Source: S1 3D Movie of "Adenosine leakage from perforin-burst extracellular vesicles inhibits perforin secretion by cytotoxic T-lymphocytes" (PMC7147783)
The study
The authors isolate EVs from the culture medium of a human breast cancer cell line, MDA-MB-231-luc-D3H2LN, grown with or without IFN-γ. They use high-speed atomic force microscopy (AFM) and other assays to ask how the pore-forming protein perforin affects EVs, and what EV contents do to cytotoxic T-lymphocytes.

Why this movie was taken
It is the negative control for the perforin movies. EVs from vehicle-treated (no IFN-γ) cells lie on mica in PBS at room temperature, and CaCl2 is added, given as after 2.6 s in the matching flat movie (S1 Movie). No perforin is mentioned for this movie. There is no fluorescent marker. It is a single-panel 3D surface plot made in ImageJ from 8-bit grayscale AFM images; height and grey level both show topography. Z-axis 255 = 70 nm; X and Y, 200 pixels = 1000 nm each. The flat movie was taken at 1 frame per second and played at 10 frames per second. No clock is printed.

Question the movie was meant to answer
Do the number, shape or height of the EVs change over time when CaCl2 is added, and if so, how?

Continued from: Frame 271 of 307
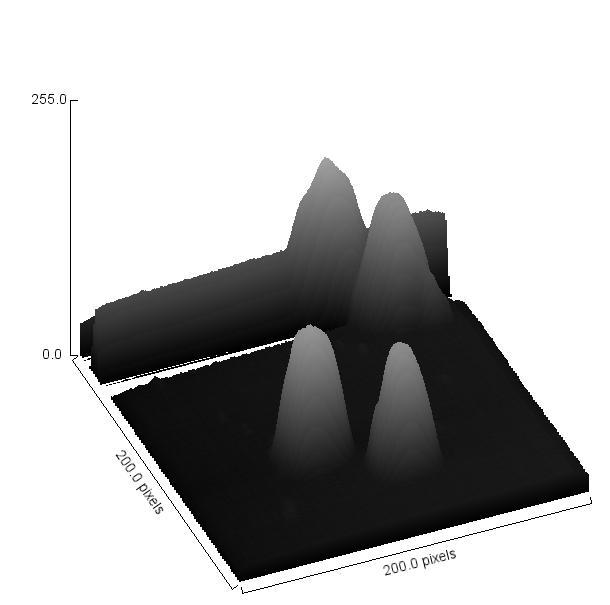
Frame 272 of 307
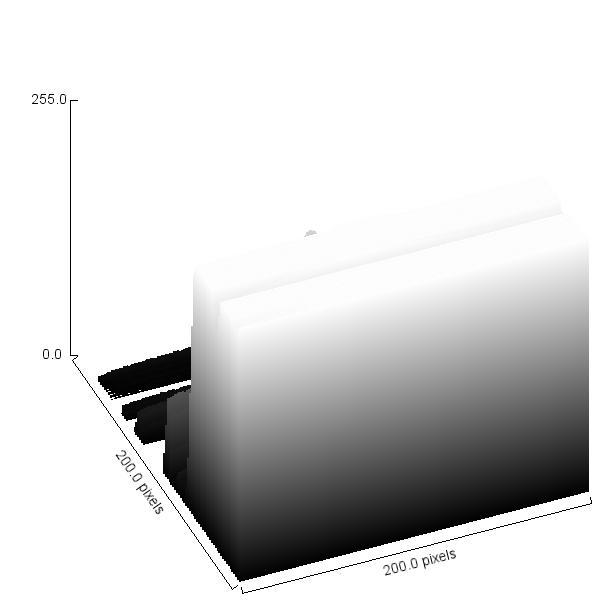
All three EVs are effectively unmeasured in this scan, so it says nothing about whether their membranes changed. Across roughly the near third of the field, bare mica rises to the 70 nm ceiling, while strips farther back read very low or drop out of range. No swelling vesicle or Ca²⁺-driven membrane fusion could lift solid mica into a wall spanning the whole scan width. The cantilever or stage has been displaced vertically, perhaps by handling or renewed liquid exchange, more strongly than in frames 26–27; lost feedback would look similar.

Behind the wall the EVs are traced only as broken, sideways-shifted fragments. One small summit shows above it, and is probably a fragment of the notched neighbour riding on a raised baseline. Fragments lie roughly where each of the three EVs would be after a shared shift of the stage, so they are probably still on the mica. Their heights and survival must be judged once the mica reads flat again.

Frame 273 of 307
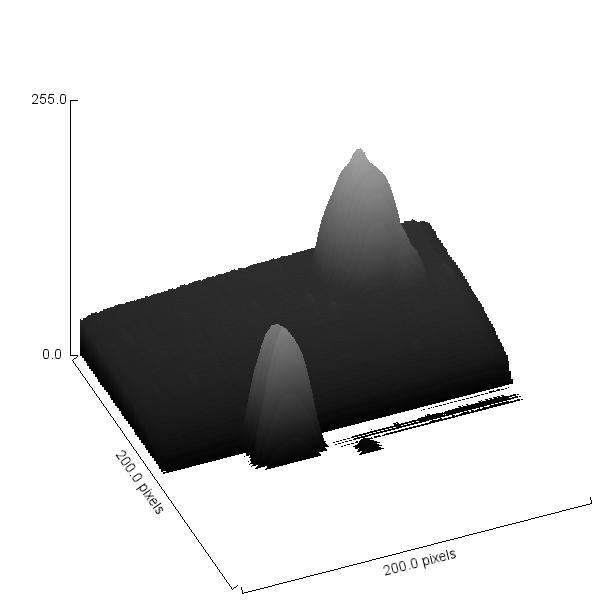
At least two EVs survive the jolt still attached and separate, so the wall at frame 272 was not membrane fusion or swelling. With the mica readable again over roughly the far half of the field, the originally tallest EV and its notched neighbour stand as discrete domes, about 100–110 nm from where they lay before the jolt. The stage has probably slipped beneath the scan. The neighbour's base and the near mica are out of range, as expected if the cantilever or stage is still drifting vertically during the scan.

The smallest EV is not measured. A low fragment beside the neighbour is probably its summit just above the plot floor, which would mean it persists, but its shape and height must wait. No separate fourth peak stands beyond the originally tallest EV, as expected if frame 271 retraced that vesicle during the slip.

That EV again shows a pointed summit above a shoulder, and the small body is still at its foot. Its height above the mica beside it is the same as before the jolt, about 34 nm, so the lost cap has not rebounded. Changed tip contact is the simpler explanation for the point.

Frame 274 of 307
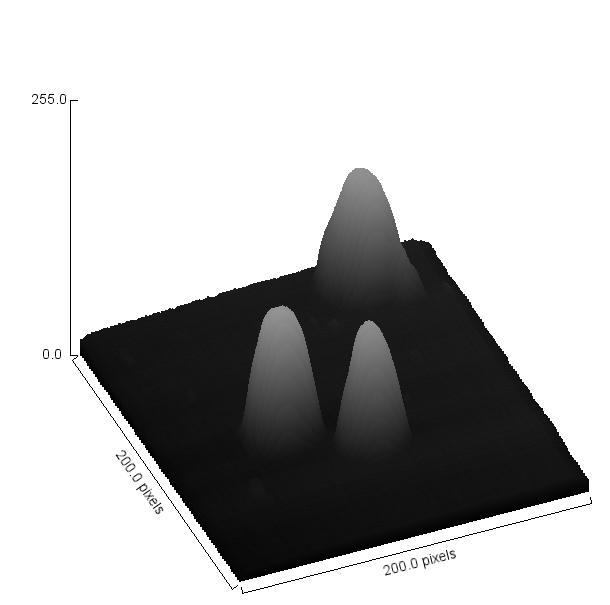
All three EVs have survived the second jolt closed, attached and separate, a little over 4 min after what was probably the CaCl₂ addition. Level mica returns across the whole field, and the smallest EV reappears as a complete smooth dome. Its absence was therefore lost tracking, not rupture or detachment. All three lie about 105–115 nm from their places before the jolt with their spacing preserved, so the stage slipped and the EVs did not. No fourth vesicle is present, which fits a retrace at frame 271.

The originally tallest EV reads about 5 nm lower than in the last scan, but the mica beside it drops by the same amount, so its true height is nearly unchanged. The notched neighbour reads about 5 nm higher now that its base is back in range, which is likewise baseline recovery rather than swelling.

The pointed summit of the originally tallest EV has rounded off again, so it was a one-scan change in tip contact. The neighbour also remains smooth-topped. The membranes have withstood a strong mechanical disturbance, still without sign of gross calcium damage.

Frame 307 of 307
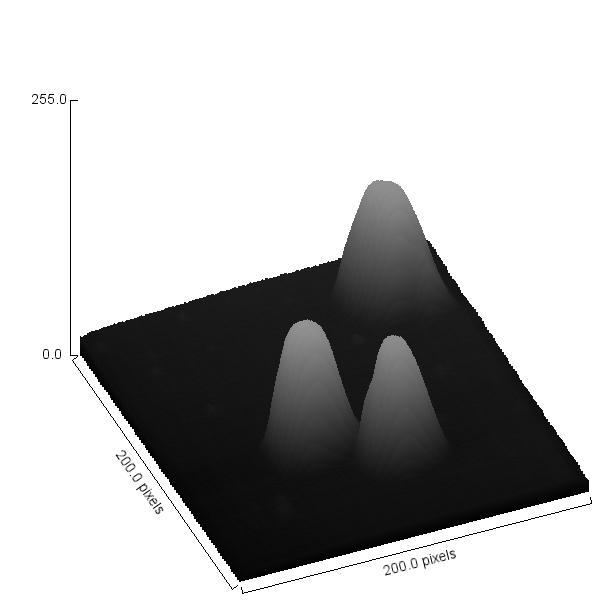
All three EVs reach the end of the movie closed, attached and separate, nearly 5 min after what was probably the CaCl₂ addition. Their heights hold within about 1 nm, so the second jolt leaves no delayed collapse. Their shared movement of roughly 80 nm includes a step of about 45 nm at frames 278–279, partway through an image, which is probably another repositioning of the scan. The rest is slow drift of the mica under the scanner.

From about frame 296, all three EVs broaden, with flanks stretched toward the same side, until the feet of the two shorter EVs nearly meet. Their summits stay almost equally spaced and all three footprints grow by a similar fraction, so this is not fusion. It resembles the stretching at frame 49 and is probably poor tip tracking on the descending slope, though spreading cannot be excluded because the movie ends first.

Over the whole run EV number is unchanged, and the small body at the foot of the originally tallest EV stays in place. The clearest lasting change is slow rounding of that EV, which loses its cap and about 20 nm of height, so all three end at 33–35 nm. Calcium without perforin therefore causes no gross damage here, but a subtle effect cannot be separated from repeated tapping, and small leaks would not show.

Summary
Three EVs shed by breast cancer cells, each a closed bilayer around cytosol-derived cargo, adhere to mica as low domes. A much smaller body, about 17–18 nm high, touches the foot of the tallest. The EVs resist rupture while the tops of two of them yield. They are stable for the first 25 s. A jolt at frames 26–28 (about 26–28 s) probably marks CaCl₂ addition, and all three have the same gross shape on flat mica at frame 29.

From about 75–90 s the tallest EV settles almost steadily until about 187 s, then nearly stops. By the plot's scale it falls from roughly 55 to 33–34 nm. Its neighbour's small peak flickers, then disappears by about 246 s, with the EV falling from about 44 to 35–36 nm; the smallest EV loses only about 2–4 nm. All three end at 33–35 nm, and the former tallest is no longer the tallest. A second jolt at 271–273 s detaches none of them.

Slow drift, repositioned scans (57–58, 154, 219–220 and 278–279 s) and stage slip during the second jolt explain their movement. Matched one-sided broadening around 49 s and from about 296 s is probably poor tip tracking. Repeated tapping on soft membrane or surface material is the likeliest cause of the rounding, but slight volume loss or a slow Ca²⁺ effect remains possible.

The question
The movie answers this partly. EV number does not change: the same three separate EVs, and the small body beside one of them, are present at frames 1, 29, 153, 259 and 307. Losses during the jolt (frame 272) are reversed by frame 274. Calcium causes no immediate change in gross shape or height (frames 25 versus 29).

Shape and height do change later. The tallest EV loses more than a third of its height and rounds (frames 29, 153, 193, 259). Its neighbour smooths by frame 246 and the smallest EV changes little. The tallest EV's measured volume ends within a few per cent of its start, and the part above 34 nm held only about 7% of it. Tip broadening affects these volumes, but they fit loss or redistribution of a cap better than emptying of the vesicle.

None of these EVs bursts. In this study's perforin movies, bursting instead opens a hole nearly to the mica and leaves a crescent or rim. In one of those movies the tallest EV also sinks for minutes before it bursts. Since an EV here sinks without perforin, slow sinking alone should not be read as perforin damage.

Ca²⁺ therefore does not rapidly rupture, fuse or detach these EVs, but the slow change cannot be assigned to it. The addition is unmarked, the baseline lasts only 25 s, and there are three EVs and no calcium-free run.

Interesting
1. The EVs lose roughly 20, 8 and 2–4 nm under the same tip and converge on similar heights. The small body beside the tallest loses only about 1 nm, so a change of height scale is unlikely. Different stiffness, internal pressure, cargo or protein coat could explain the differences; so could tapping that removes whatever protrudes furthest. I am fairly sure of the differences, unsure of their cause. Force curves on individual EVs, tapping-force series and matched scans with and without Ca²⁺, or with EGTA, would test it.

2. The notched neighbour's peak comes and goes before vanishing, while the smallest EV's top stays smooth after its early unevenness. The peak could be a mobile protein cluster or adsorbed corona rather than bilayer. My confidence is low to moderate, because tip changes can mimic it. Gentle protease treatment, purified protein-free liposomes and tip-shape calibration would help.

3. The small body at the tallest EV's foot persists from the first frame to the last, through both jolts and the loss of the EV's cap, without fusing or detaching. It is real, but whether it is a small docked vesicle, a membrane bud or a protein particle is a guess. Higher-resolution AFM, cryo-EM of the same preparation, or membrane-dye imaging correlated with AFM could identify it.

